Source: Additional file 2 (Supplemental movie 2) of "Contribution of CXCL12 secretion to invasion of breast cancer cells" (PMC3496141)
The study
The authors compare mammary tumors in transgenic mice carrying different versions of the receptor Neu (HER2/ErbB2), and ask how tumor cells behave in the living tumor during early steps of metastasis. Neu-NDL is an activated receptor; Neu-YB and Neu-YD are forms in which the main C-terminal tyrosines were mutated and a single one (1144 or 1227) was added back.

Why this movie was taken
It is one of three matching movies, one per strain; by file order and caption this one is Neu-YD. The primary tumor of an anaesthetised mouse was exposed by skin flap surgery and imaged by multiphoton microscopy (880 nm excitation, 25x objective, 2.3x zoom). Tumor cells express cyan fluorescent protein (cyan). The paper does not say what the magenta signal is. Single panel, 15 frames; stacks through 100 µm in 5 µm steps were taken every 2 min over 30 min. No clock is printed. White arrows were added by the authors to mark areas of interest. Scale bar 25 µm.

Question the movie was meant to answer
Do tumor cells in this living tumor move or extend protrusions during the recording, and if so, where and how much?

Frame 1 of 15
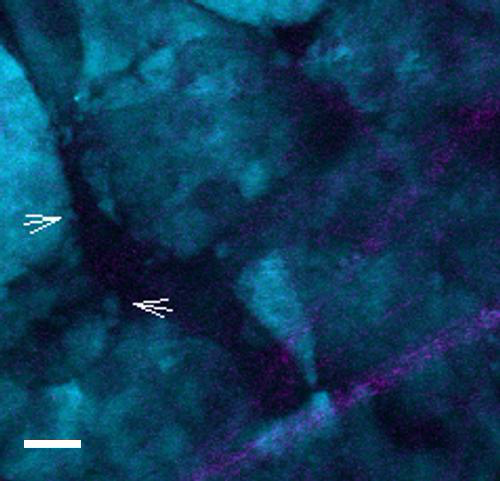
This is a living Neu-YD mammary carcinoma, with its blood supply intact, in which CFP-filled tumor cells pack into nests separated by stroma. Neu drives their growth, and in this form its main C-terminal signalling is carried by one restored tyrosine, 1227, which in other work recruits the adaptor Shc. Adaptors of this kind feed Ras and PI3K pathways that can also reach the actin machinery, so the experiment asks whether this restricted signalling lets cells push out protrusions or crawl, the first steps toward invasion.

At the start, most tumor cells sit in cohesive masses whose individual borders are hard to resolve. The nests border a CFP-poor gap up to roughly 25 µm wide, probably stroma, interstitial space or a vessel. Both arrows point to nest margins facing this gap, where cells would have room to extend. One bright wedge-shaped body stands apart, tapering to a thin tail that nearly meets CFP-positive material along a straight fibrous band. At about 60 by 25 µm it is large for one cell; it is called the isolated cell here, but a small cord of cells is possible. The band's unidentified second signal is probably collagen second harmonic, judging by its fibrillar form. The wedge shape suggests polarity, but it could equally be stretched or confined by matrix; one frame cannot show that it is migrating.

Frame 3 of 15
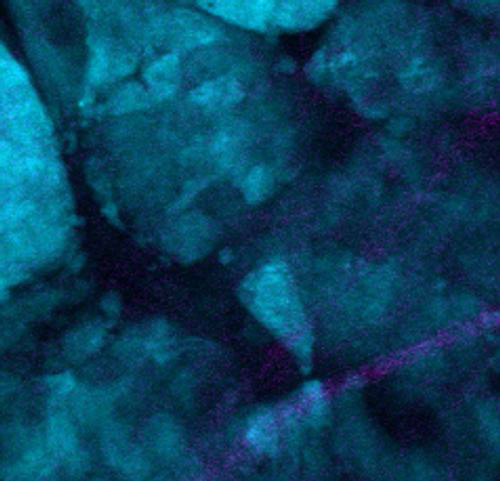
Breathing or a similar brief jolt carries this tumor bodily; it does not squeeze it. At the third time point the lower nests, the band and the tail region are displaced by several micrometres, but everything at that level moves alike on both sides of the field while the upper nests do not. A raster scan gives this pattern when the whole tissue moves briefly while those lines are recorded, a known artefact of living-animal two-photon imaging (PMC7187339). The isolated cell's apparent shortening therefore has no biological meaning: allowing for the displacement, it stays about 60 µm long, and it keeps its place between its neighbours. Slower drift moves the whole field 2–3 µm.

The event that belongs to the cells is at the arrowed margins. At the upper one a blunt nub goes from about 2 to 3.5 µm beyond its nest edge. It may be an actin-driven protrusion or a membrane bleb; CFP fills the cytoplasm and cannot tell these apart. The rounded cell at the lower arrow also becomes more distinct. CFP brightens while the band's signal dims, suggesting a moving focal plane that could expose both, so persistence and growth are the test.

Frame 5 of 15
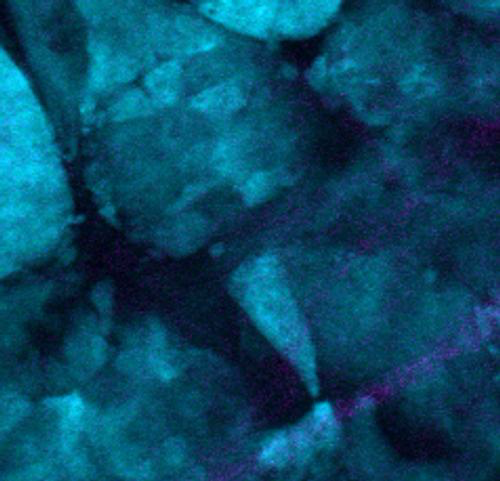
The tumor does not rebound from a squeeze; another brief whole-tissue movement is caught at a different level of the scan. At the fifth time point the nub, the isolated cell's broad end, the round body and the nests beside them all jump back together, whatever their type or position across the field, while the tail region has returned from its earlier displacement. The isolated cell looks over 60 µm and stretched only because its two ends were recorded in different phases of this movement. Once that is allowed for, its length stays about 60 µm, its tail keeps a 3–4 µm gap from the CFP-positive material, and its outline shows no new protrusion. Its joint movement with neighbours therefore gives no evidence of tethering or traction.

Against its own nest margin, the nub at the upper arrow lengthens from about 3.5 to 5 µm and brightens relative to the nest. Persistence and growth over minutes favour a real protrusion over a short-lived bleb, although a focal plane sliding onto an existing process would look similar. The lower arrowed cell's elongation is mostly the same scan distortion; its tip gains at most about 1 µm.

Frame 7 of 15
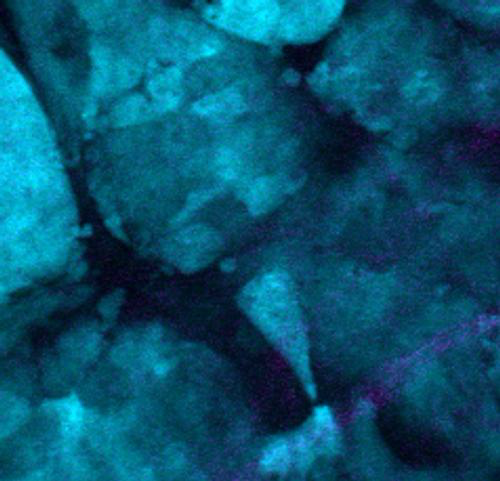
Tumor cells at both arrowed margins now reach a little further into the gap, while the nests themselves hold their arrangement. Relative to its nest edge, the upper nub lengthens from about 5 to nearly 6 µm and becomes a knob on a narrow neck. It remains the better candidate for local cell activity, although the rounder shape weakens the preference for an actin-driven protrusion over a bleb.

The lower arrowed cell extends by about 3 µm beyond its neck, mostly in the first two minutes, while the neck keeps its place against the neighbouring nest. This could be a bulge or protrusion pushed into open space. A tilted cell entering the focal plane could give the same result, and CFP continues to brighten as the band dims, so the two are not separated here. Its apparent tilt at the seventh time point is a scan distortion caused by another brief whole-tissue movement, which shifts everything at that level equally.

The isolated cell's apparent shortening has the same cause. With that movement allowed for, it stays about 60–62 µm long and gains no ground on its neighbours, so nothing here shows contraction or elastic loading. A faint small body also begins to show just off the nest margin below the nub.

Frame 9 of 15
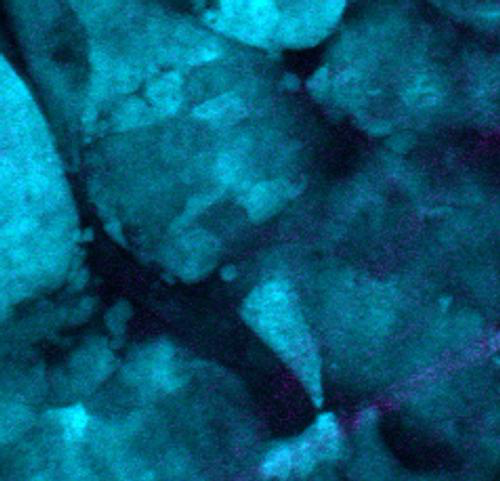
The tumor holds still internally while the whole field drifts about 2 µm. The last two minutes are free of breathing displacement, and every level of the tissue moves by the same roughly 1 µm, so nests, isolated cell and band keep their spacing. The isolated cell remains about 61 µm long and gains no ground. Its larger apparent movement in the first two minutes is only the return from the previous brief displacement. Equal movement of both ends shows that it travels with the tumor; it does not show that it is tethered.

The upper nub settles at about 6 µm, still knob-shaped, so its early extension has slowed or stopped. The lower arrowed cell is pear-shaped on a narrow neck with a small lobe at its base, and its tip advances no more than about 1 µm. The lobe could be cortical bulging, but a small focus shift is at least as likely, since nearby cells also become more distinct.

A round body roughly 6 µm wide beside the isolated cell persists, and a fainter small body is now distinct just off the nest margin below the nub. With CFP rising and the band fading together, gradual exposure by focal drift could explain these without new blebs or fragments.

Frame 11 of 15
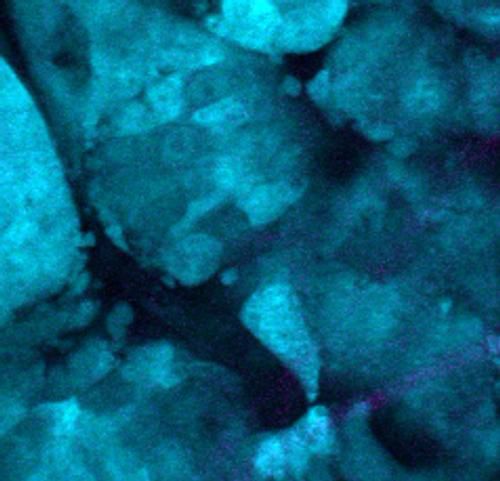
The tumor shows no new squeeze. At the eleventh time point a brief whole-tissue movement again displaces only the lowest part of the scan, carrying the lower nests, the band and the isolated cell's tail together by several micrometres. The isolated cell's shortening, bent tail and bulging lower side are distortions from this: with the displacement allowed for, it is still about 61 µm long with the same smooth taper. There is therefore no sign of either compression or active retraction. The rest of the tumor keeps drifting slowly, less than 1 µm per minute.

At the gap, the upper nub stays near 6 µm, so its earlier extension has levelled off rather than developing into sustained outgrowth. The lower arrowed cell keeps its oval head on a narrow neck and its tip moves by less than 1 µm. Stability of both shapes over several minutes argues against rapidly cycling blebs, which in other cells usually swell and retract within a minute or two; sampling every two minutes could still miss such a cycle. The fibrous band keeps dimming while CFP brightens across the nests, fitting a plane that slowly changes depth better than bleaching, which would lower CFP.

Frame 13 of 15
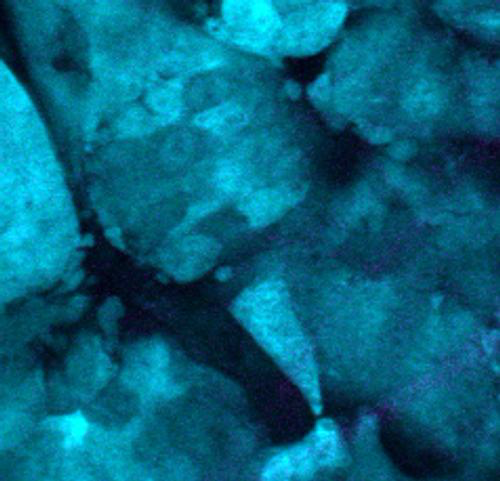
The tumor keeps its internal arrangement, and no cell shortens, lengthens or crawls measurably. In the first two minutes the lower tissue returns from the previous brief displacement; in the next two, another such movement catches the level of the isolated cell's broad end and the lower arrowed cell, and all cells at that level shift together. These two displacements make the isolated cell seem to lengthen at one end and then the other. Its length, once they are allowed for, stays at about 60–61 µm and its outline remains a smooth wedge. An elastic stretch is not supported, because unrelated structures across the whole field shift by the same amount.

The lower arrowed cell's thin stalk is likewise exaggerated by the displacement, and its tip stays within about 1 µm of its place relative to its neck. The upper nub holds at about 6 µm, and the round body beside the isolated cell persists unchanged. These margins are now quiet: if the nub was pushed out by actin or pressure, it has become stable rather than retracting or growing on. The further fall in the band's signal again suggests slow focal change, so structures above or below this plane may behave differently.

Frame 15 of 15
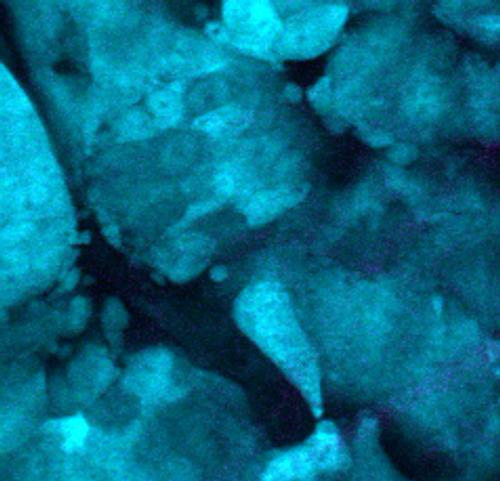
The tumor ends the recording without rearranging. Brief whole-tissue movements displace an upper level of the field at the fourteenth time point and the level of the isolated cell's broad end at the last, so its apparent shortening, recovery and rounding do not report compression or cortical activity. Allowing for them, the isolated cell is about 60 µm long, as at the start, and still sits between the same neighbours.

The upper nub stays near 6 µm and the lower arrowed cell's tip changes by about 1 µm or less. The round body also rides with its margin without clear growth.

Over 28 minutes, this tumor shows no crawling and two small changes at the arrowed margins. The upper nub extends from about 2 to 6 µm, nearly all in the first 14–16 minutes, and then holds. The lower cell's tip gains about 6 µm on its neck between 2 and 16 minutes and little afterward. Slow protrusion is plausible at both, but the CFP signal rose about 70% while the band lost more than half of its signal, so a focal plane moving onto existing structures could account for some or all of it. This single field cannot show that tyrosine-1227 signalling limits motility.

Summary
In this living Neu-YD carcinoma, CFP-expressing tumor cells are packed into cohesive nests separated by CFP-poor spaces, with a straight band that is probably collagen. Neu-driven signalling can in principle reach actin, but over 28 minutes the nests keep their arrangement. The whole field drifts about 14 µm, roughly 0.5 µm per minute. Brief movements, probably breaths, also displace one or two levels of many frames by several micrometres. Every structure at that level shifts alike across the field, as expected when the scan records a moving tissue line by line (PMC7187339), so the apparent squeezing and stretching is not tissue strain. With these movements allowed for, the isolated wedge-shaped cell, which may be a small cord, stays about 60 µm long throughout. Small changes remain at the two arrowed margins. The upper nub extends from about 2 µm to 3.5 µm by 4 min, 5 µm by 8 min and 6 µm by 12–16 min, then holds. The lower cell's tip gains about 6 µm on its neck between 2 and 16 min, then little. CFP brightens about 70% as the band loses more than half of its signal, which suggests slow focal drift.

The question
The movie answers this partly. No tumor cell crawls: the isolated cell keeps its length and its place between the nests and the material beyond its tail (frames 1–15). Local extension does appear at both sites the authors marked. At the upper arrow a nub grows by about 4 µm (frames 1–9), at most about 0.4 µm per minute, and becomes a stable knob. At the lower arrow a rounded cell lengthens into the gap, most clearly between frames 5 and 6. Slow protrusion or bulging is plausible, but focal drift onto existing structures could produce part or all of it. One field over 28 minutes cannot exclude slower migration or attribute the limited motion to tyrosine 1227.

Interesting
First, both arrowed structures lengthen in the first half of the recording and then nearly stop, while the isolated cell keeps its length. This could be a brief burst of protrusion, perhaps after surgery, or a focal plane that settles. I am confident of the apparent lengthening, but not of its cause. Following each structure through the full z-stack, with an actin reporter and a membrane label, would separate these.

Second, rounded bodies about 5–8 µm wide line the nest margins, most distinctly from frame 9. They could be blebs, apoptotic fragments, small cells or sections through larger ones. My confidence in any identity is low, since focal drift may have revealed them. A membrane label, actin reporter and caspase reporter in finer z-stacks would separate these.

Third, neighbouring nests differ sharply in CFP brightness, and the brightest stay bright throughout even as the whole field brightens. This could reflect clonal differences in promoter activity, or depth and scattering. The difference is clear but its cause is not. Lineage barcoding and sectioned-tissue staining for CFP and Neu would help.

